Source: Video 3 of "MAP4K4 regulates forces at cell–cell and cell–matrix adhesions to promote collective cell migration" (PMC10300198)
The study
The authors use A431 human squamous (epidermoid) carcinoma cells, which grow and migrate as small clusters, and change MAP4K4 by knockout, kinase inhibitor or overexpression to ask what it does in cell migration and adhesion.

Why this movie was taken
To follow tagged MAP4K4 together with a cell–cell junction marker in living cells. It is the second of two examples. The cells express wild-type MAP4K4 fused to eGFP (left panel, labelled MAP4K4) and E-cadherin fused to mRuby, an adherens junction marker (right panel, labelled E-Cad). The panels are the two channels of one recording. Both are grayscale and appear inverted, so darker means more signal. The amount of eGFP–MAP4K4 can differ between cells. No drug treatment is mentioned. Confocal time-lapse, 63x objective; the caption gives one frame every 15 s (150 frames, so about 37 min if every frame is kept). No clock or scale bar is visible in the frames supplied.

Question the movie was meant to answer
Where is MAP4K4 in these cells over time, and how do the cells and their contacts behave?

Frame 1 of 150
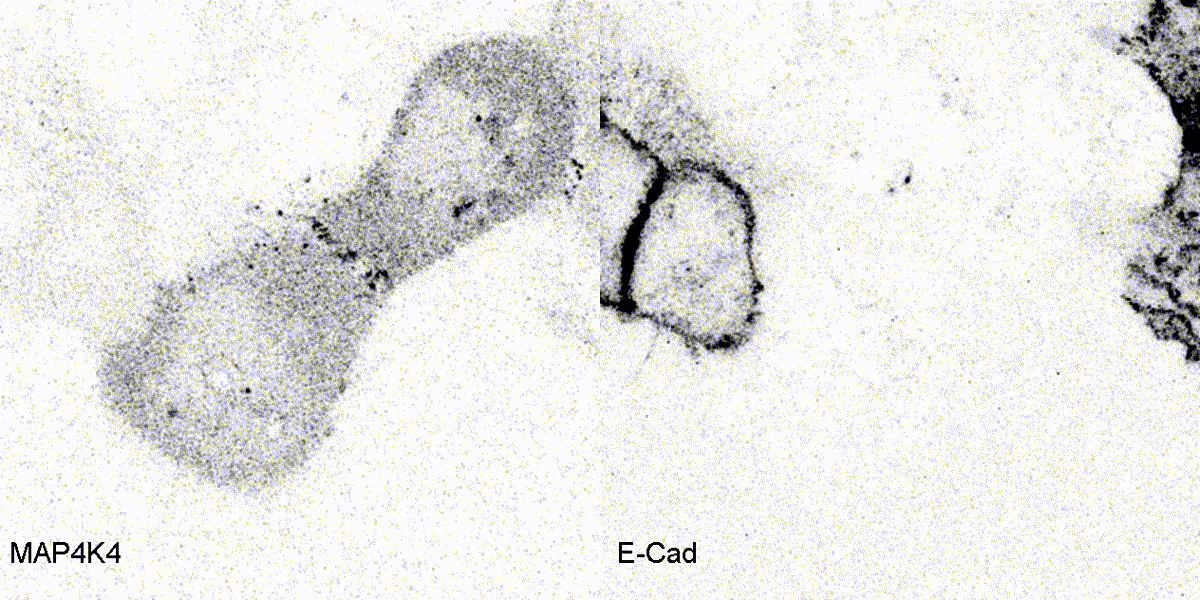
A431 carcinoma cells move as small clusters, so each cell must pull on its substrate and its neighbours while staying attached to them. E-cadherin binds between neighbouring cells and links through catenins to contractile actomyosin, so junctions carry force. MAP4K4, a Ste20-family kinase, is known from other cells to promote focal adhesion turnover and to act on the cortical cytoskeleton. The movie asks whether it also sits at cell contacts, and how those contacts behave when it is present.

At the start, two cells carry most of the eGFP–MAP4K4. The kinase is spread through their cytoplasm and is weaker over the probable nuclei. It also concentrates in puncta, some lined up across the narrow bridge where the two cells meet, others where the upper cell borders its neighbour. These could be contact or adhesion clusters, vesicles, or membrane left on retraction fibres.

Tagged E-cadherin forms a thick, continuous junction between two neighbours low in MAP4K4. Each MAP4K4-rich cell also borders an E-cadherin-expressing cell: the lower one fits against a low-MAP4K4 neighbour, and the upper one fits into the concave edge of an E-cadherin-rich cell. Only the contact between the two MAP4K4-rich cells shows almost no tagged E-cadherin. Uneven expression of the construct could explain this, so it does not show that MAP4K4 removes E-cadherin, and untagged E-cadherin may still hold the pair together.

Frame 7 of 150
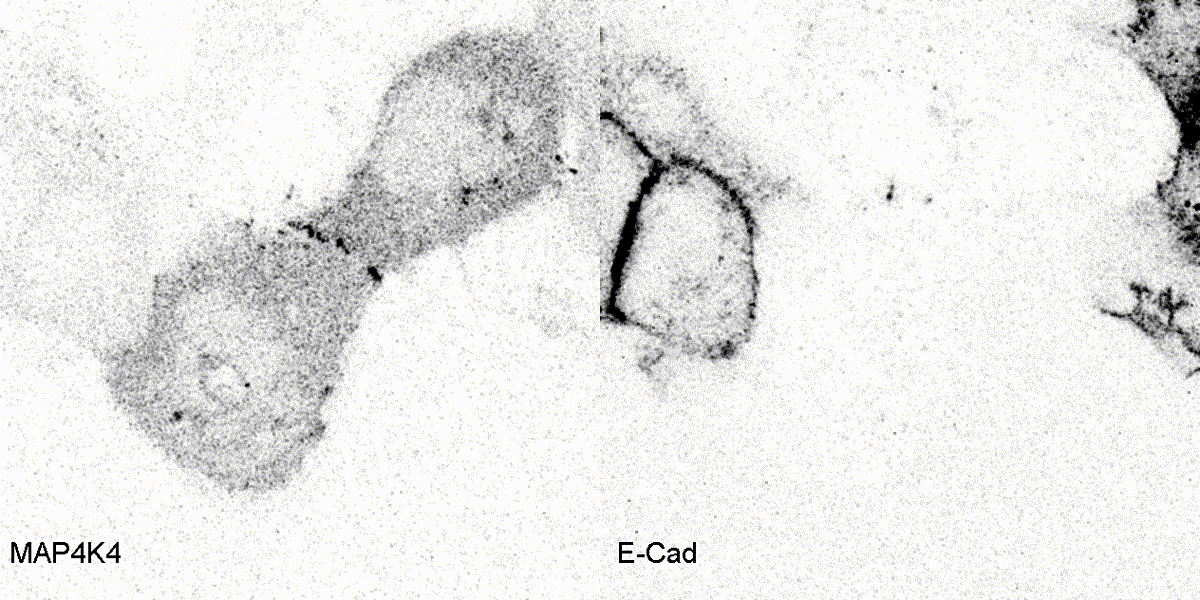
The MAP4K4-rich pair is reorganising its contact within about 90 s. The scattered MAP4K4 puncta across the bridge draw into a straighter, more continuous line, and the loose cluster at one end condenses into a single dense spot. Membrane pulled taut by contractility, or clustering of MAP4K4 on a junction scaffold, could produce this. Either favours a contact-associated pool over randomly moving vesicles, although tagged E-cadherin remains undetectable along this line.

One small punctum just outside the bridge carries both MAP4K4 and E-cadherin, and the two move together, so it may be a junction remnant or a shed piece of contact membrane. Bleed-through is unlikely, since brighter MAP4K4 puncta lack E-cadherin signal.

The low-MAP4K4 neighbours keep their thick E-cadherin junction. Beside the upper MAP4K4 cell, an E-cadherin-rich neighbour rapidly folds and re-extends a protrusion, probably actin-driven ruffling, while its main body barely moves.

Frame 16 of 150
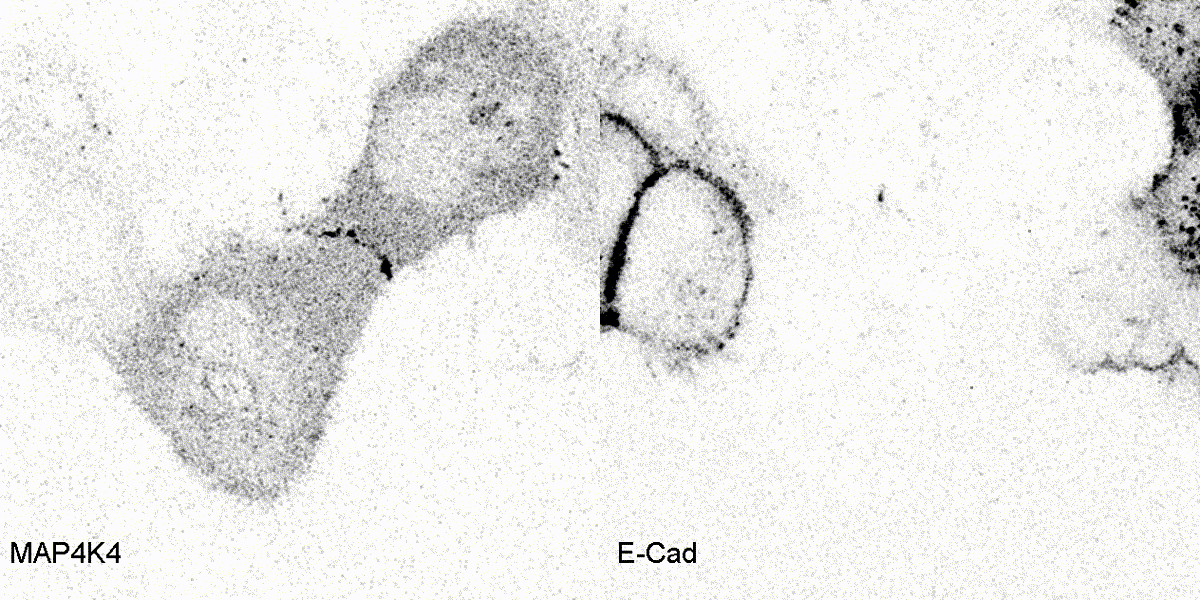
The E-cadherin-rich neighbour of the upper MAP4K4 cell spreads its protrusion in just over two minutes. Its crumpled ruffles first sweep outward as a long fold, which then breaks up and fades, leaving a thin, faint sheet with a sharp, E-cadherin-marked margin. Actin polymerisation probably drives this, as in other lamellipodia. The tagged E-cadherin here most likely follows free plasma membrane, darkest where it is folded, rather than marking a new junction.

The MAP4K4-rich pair stays attached and changes far more slowly. Its MAP4K4 line persists, now shorter and bowed toward the upper cell, and the dense spot at one end lengthens along the cell edge, while the lower cell's flank becomes smoother and straighter. Cortical tension concentrated at the contact's end could do this, though force is not measured. Persistence supports a contact-bound MAP4K4 pool, still without detectable tagged E-cadherin.

The double-labelled punctum keeps both markers as it drifts slightly, and the low-MAP4K4 neighbours hold their thick junction while only small protrusions at their free edge come and go.

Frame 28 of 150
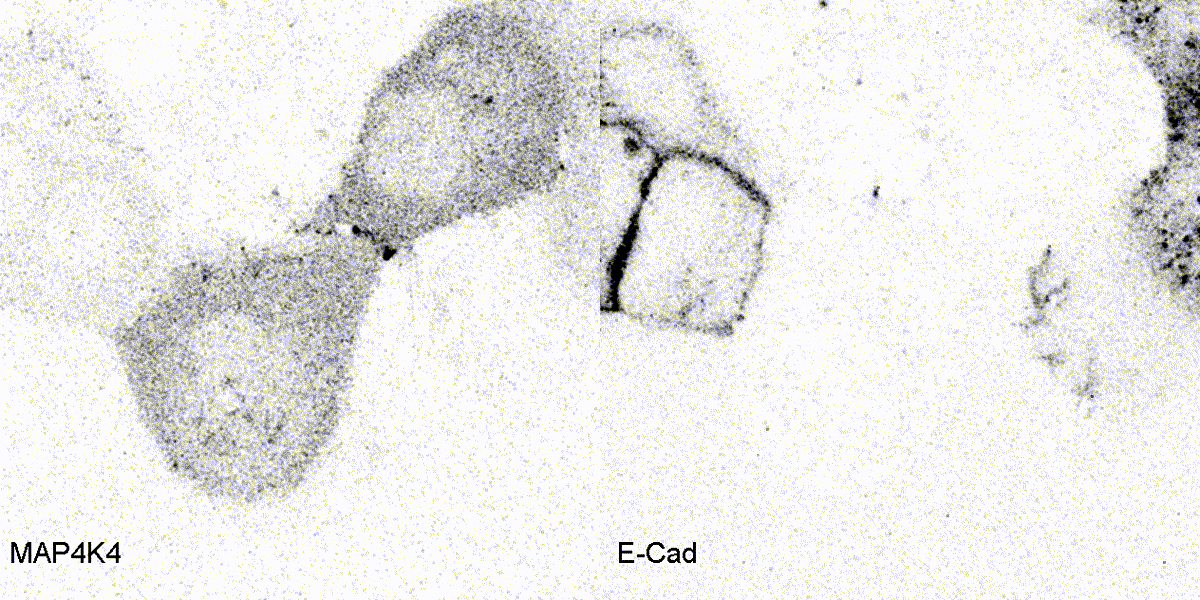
The low-MAP4K4 neighbours are pulling their borders straight. Over about three minutes, the cell with the thick junction changes from rounded to angular: its fine free-edge protrusions withdraw, its bowed junction straightens and thins toward the upper end, and a corner forms where the E-cadherin-rich upper border meets a much fainter side. Rising cortical tension could do this. A neighbour alone does not set the E-cadherin level, because the lower half of the faint side lies against the lower MAP4K4-rich cell, where tagged E-cadherin is barely stronger than along the free edge below. Near the three-cell vertex, a round E-cadherin-rich body appears, darkens and then partly fades. It may be internalised junction membrane or a membrane fold passing through focus.

The MAP4K4-rich pair stays attached, but its MAP4K4 line compacts toward two dense spots and the end spot shortens, as if the contact were shrinking. Tagged E-cadherin remains undetectable there.

The E-cadherin-rich neighbour's sheet advances into the space beside the upper MAP4K4 cell, then its margin crumples into branched folds, so the spreading is ruffling rather than steady advance.

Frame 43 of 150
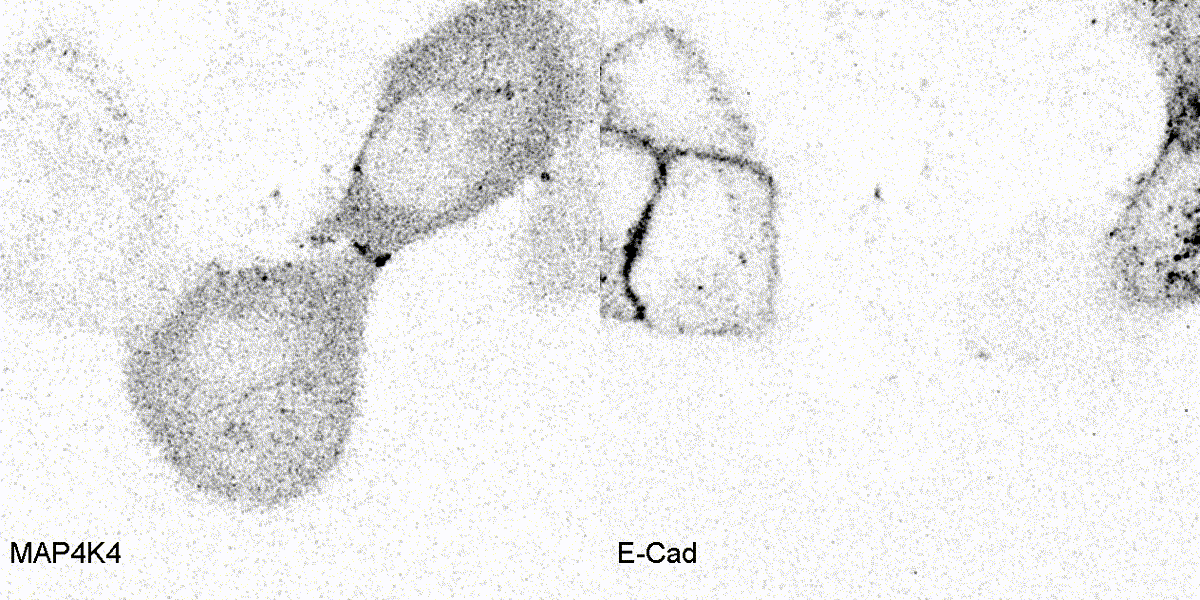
The E-cadherin-rich neighbour has switched from ruffling to moving its body. Its folds shrink and vanish within about two minutes, then a rounded lobe fills out along the upper MAP4K4 cell. The two cells already shared a border higher up; now the clear pocket that had opened in it narrows and nearly closes, an E-cadherin line follows the lobe's edge, and a MAP4K4 punctum on that border darkens. The cells are probably extending an existing contact, though apposition alone does not prove adhesion.

The MAP4K4-rich pair hangs on by a smaller contact. The upper cell tapers into a neck, the lower cell's far corner rounds up, and a gap lies beside the remaining MAP4K4 line, which again resolves into two spots. Tension on a shrinking contact fits, still without detectable tagged E-cadherin.

The low-MAP4K4 cell pushes its lower corner outward where it meets the lower MAP4K4-rich cell, as that cell rounds up, and its thick junction thins and bends near the base, so the earlier straightening was transient. This junction remodels without breaking. The round body by the vertex flattens into the border, favouring a membrane fold, while scattered internal puncta could be endocytic vesicles.

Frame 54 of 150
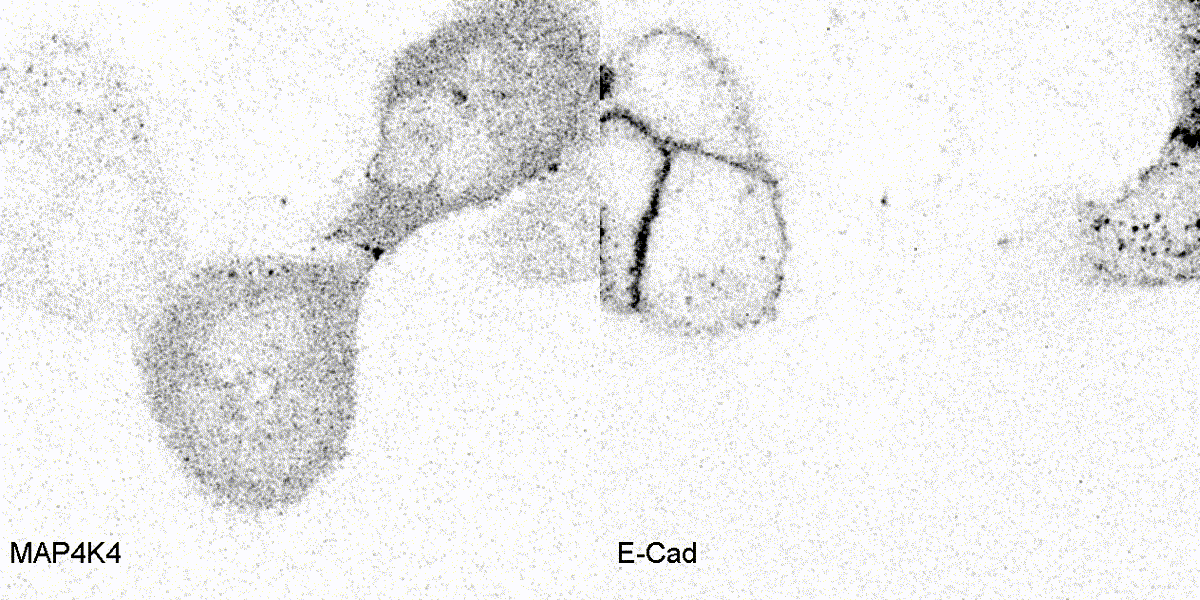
The MAP4K4-rich pair is held by a still smaller contact. Over nearly three minutes its MAP4K4 line shrinks, mostly in the last minute, leaving one dense spot at the outer end and a faint trace beside it. The upper cell's neck narrows, and the lower cell rounds up as its far side retracts. The cells probably pull on the contact as it disassembles, and the surviving spot may mark its last anchored corner. Some MAP4K4 could have dispersed or left the focal plane. Tagged E-cadherin remains undetectable along the line itself.

The low-MAP4K4 cells reverse their bend: the thick E-cadherin junction straightens again, as does the upper border, while the free bottom edge bulges outward. Pulsatile actomyosin tension on a stable adhesion could explain this repeated bending and straightening.

The E-cadherin-rich neighbour flattens its lobe and extends a tapered tip under the upper MAP4K4 cell's flank. Its E-cadherin resolves into discrete puncta, possibly endocytic vesicles, and a thin, uneven E-cadherin line with a MAP4K4 punctum follows the shared border. The two cells are closely apposed, but the line is far weaker than the thick junction, so firm adhesion remains unproven.

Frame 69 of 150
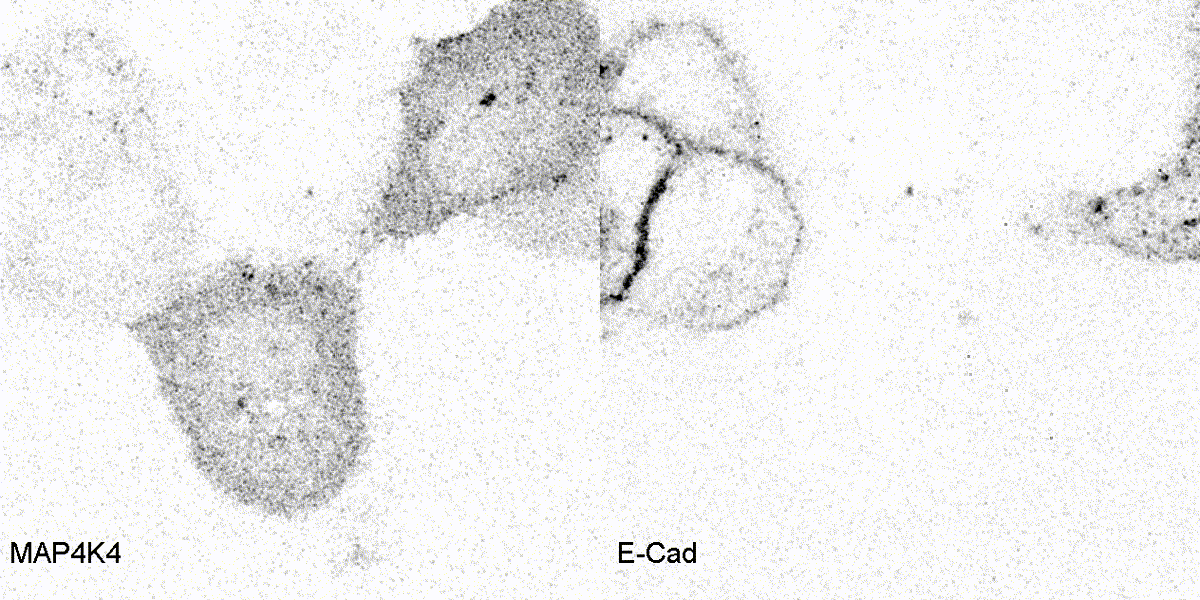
The MAP4K4-rich pair loses its cytoplasmic bridge. The last dense MAP4K4 spot persists to about 14 min, then fades over roughly a minute while the lower cell's corner parts from it, so clearing of the cluster and release of the contact are inseparable at this frame rate. A weak remnant stays on the tip of the upper cell's neck, which draws back about a minute later and leaves faint strands, probably retraction fibres or a thin membrane tether. MAP4K4 could leave because the contact is lost, or the reverse; focus may contribute. A MAP4K4 body inside the upper cell darkens, possibly clustered vesicles.

The lower cell pulls out a pointed corner along its existing border with the low-MAP4K4 neighbour. Tagged E-cadherin is now modestly stronger there than along that neighbour's free bottom edge, so this mixed contact holds while the other fails.

The E-cadherin-rich neighbour extends its tip further along the upper cell's flank. E-cadherin spots dot this border, one near a MAP4K4 punctum.

The thick junction stays straight for most of the interval, then becomes wavy and beaded while the cell rounds, consistent with tension relaxing. Internal E-cadherin puncta beside it may be endocytic.

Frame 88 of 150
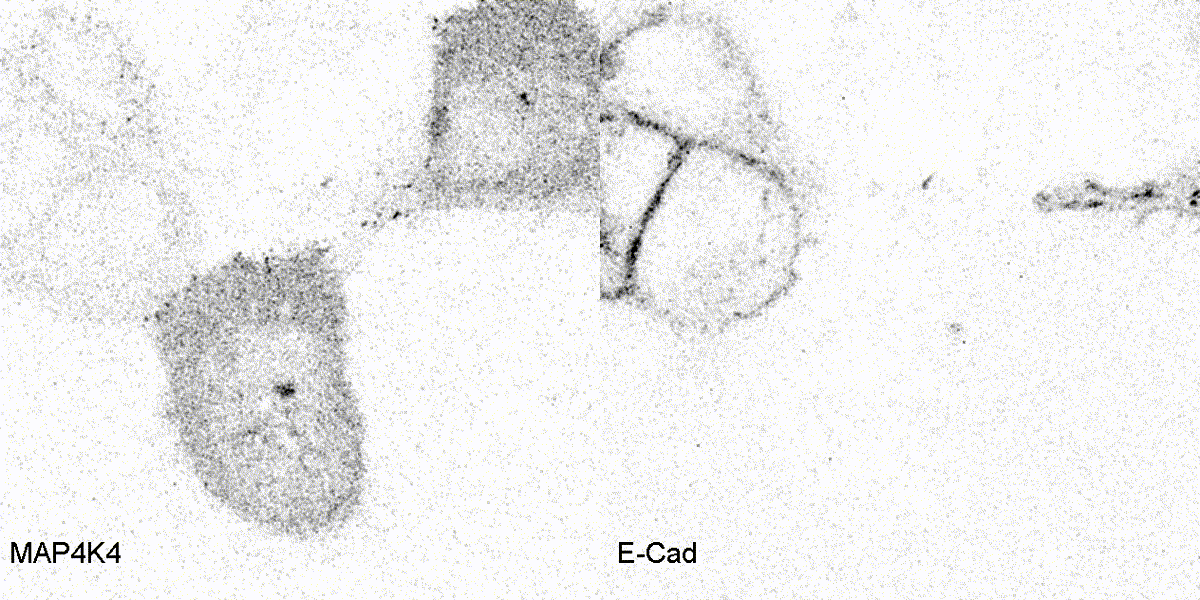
The lower MAP4K4 cell concentrates MAP4K4 at its contact with the low-MAP4K4 neighbour. From about 18 min, dense MAP4K4 puncta line up along this border, far more than along the cell's free edge, while tagged E-cadherin there reaches nearly twice its level on the neighbour's free bottom edge. MAP4K4 can therefore cluster at an E-cadherin-bearing contact without visibly clearing the cadherin. Stronger pulling on this contact after the pair parted could recruit it, but tension is not measured. A dense MAP4K4 body also sits by the lower cell's nucleus, possibly clustered vesicles.

The upper MAP4K4 cell withdraws its body, and its neck becomes a thin tail. The cytoplasm drains from that corner and the flank straightens, probably through actomyosin contraction, while MAP4K4 puncta stay behind along the tail, perhaps at residual adhesions or on retraction fibres. Faint strands still reach toward the lower cell, so complete separation is not established. The punctum carrying both markers elongates and shifts toward the retreating cell, as if tethered to it.

The E-cadherin-rich neighbour narrows from a wedge to a strip beneath the upper cell's edge and occupies less and less of the field, so it is probably withdrawing. The low-MAP4K4 cells straighten and thin their beaded junction again, supporting fluctuating tension on a stable adhesion.

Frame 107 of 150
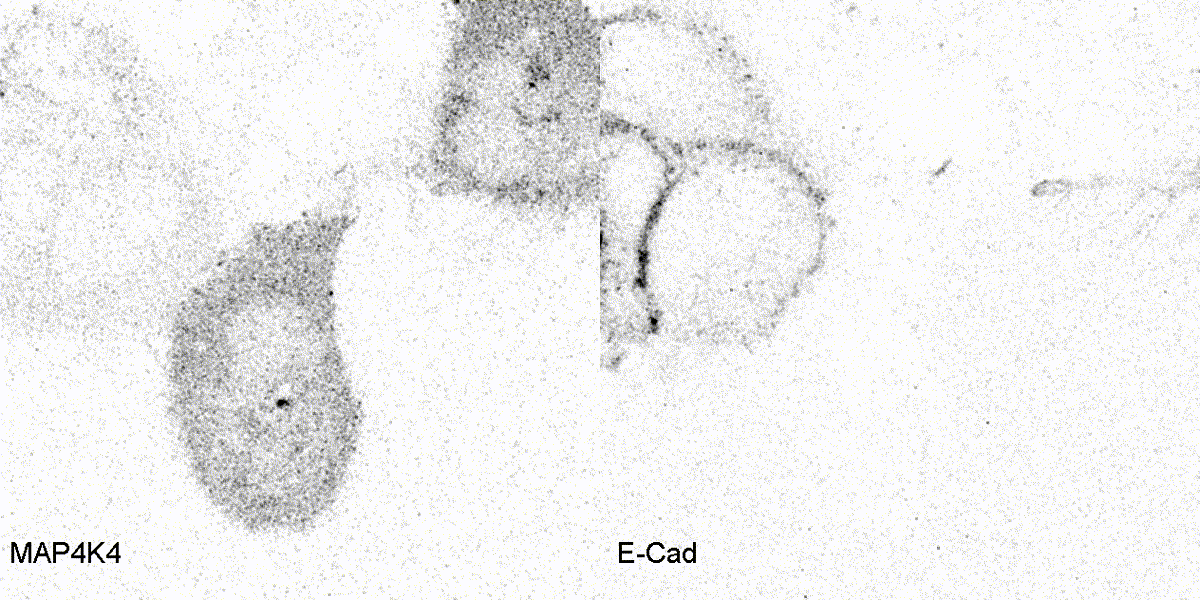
The lower MAP4K4 cell has become polarised toward its former partner. Over nearly five minutes its upper corner advances into a point and the edge below turns concave, as when contractile cortex is strung between adhesions, while its other flank lengthens its contact with the low-MAP4K4 neighbour toward the tip. That border keeps its E-cadherin and scattered MAP4K4 puncta, so it could anchor the advance. A surviving tether could also draw the cell out, since the tip points toward the rod-like remnant carrying both markers; active protrusion is also possible. The upper cell's tail and its MAP4K4 puncta fade to faint strands. The lower cell's dense MAP4K4 body lies next to the nucleus with pale vacuole-like spots nearby, which fits an endosomal cluster.

The E-cadherin-rich neighbour almost disappears from beneath the upper MAP4K4 cell, leaving a thin outline and fine fibres splayed from its edge. Withdrawal trailing retraction fibres fits best, although loss from the focal plane could contribute. Bleaching cannot explain it, because total E-cadherin in the low-MAP4K4 cells hardly changes. A second contact of a MAP4K4-rich cell is therefore being lost.

The thick junction bows and concentrates E-cadherin in its lower half, while its upper vertex splays open as the cell rounds, probably from unevenly redistributed tension.

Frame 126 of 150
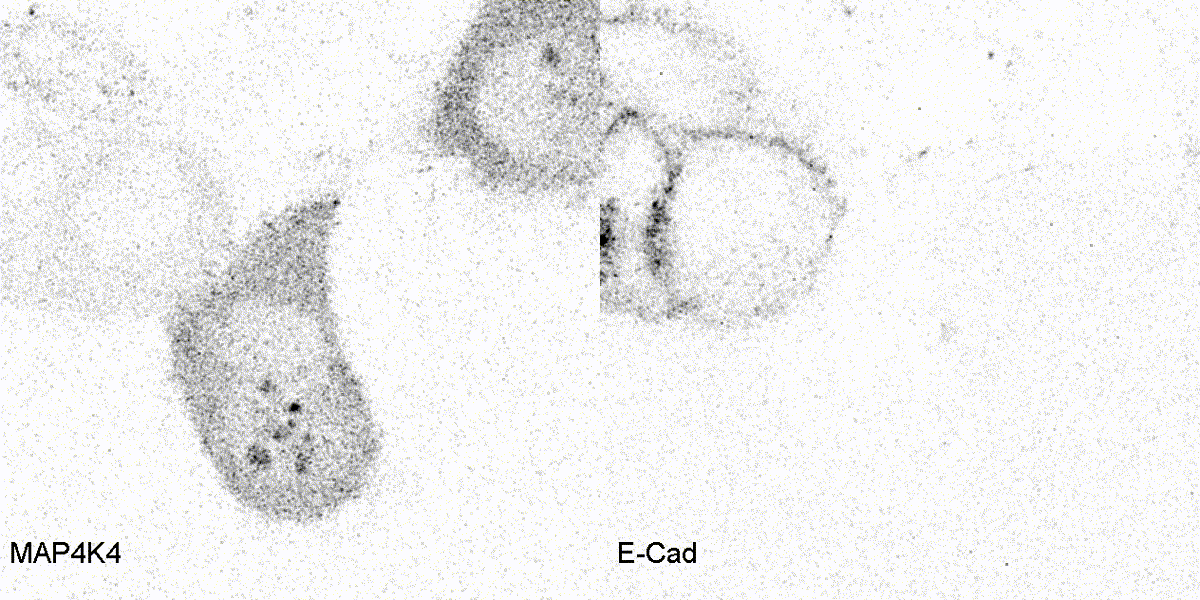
The lower MAP4K4 cell is building up internal MAP4K4 bodies. Its juxtanuclear body is joined by others within a minute or so, and their number and size then rise steadily over nearly five minutes, until a loose group occupies the cell's rear half. Endosomal trafficking or local condensation of the kinase could do this; in medulloblastoma cells, active MAP4K4 raises endocytic uptake (PMC5955425), but without an organelle marker neither is settled here. The cell stays polarised, its tip sharpening toward the remnant carrying both markers. That remnant stretches to a longer rod and then weakens, as a membrane strand under pull might, which fits a tether but does not prove one. The upper cell rounds its corner, leaving faint strands behind.

The thick E-cadherin junction first kinks, then its lower half spreads into a broad, punctate band, and its dense base fades last. The adjoining cell's E-cadherin also strengthens away from this junction, so endocytosis is possible, though a tilting junction or focus shift could also broaden the band. The contact holds.

The E-cadherin-rich neighbour's last outline breaks into faint fibres beside the upper MAP4K4 cell, completing its apparent withdrawal.

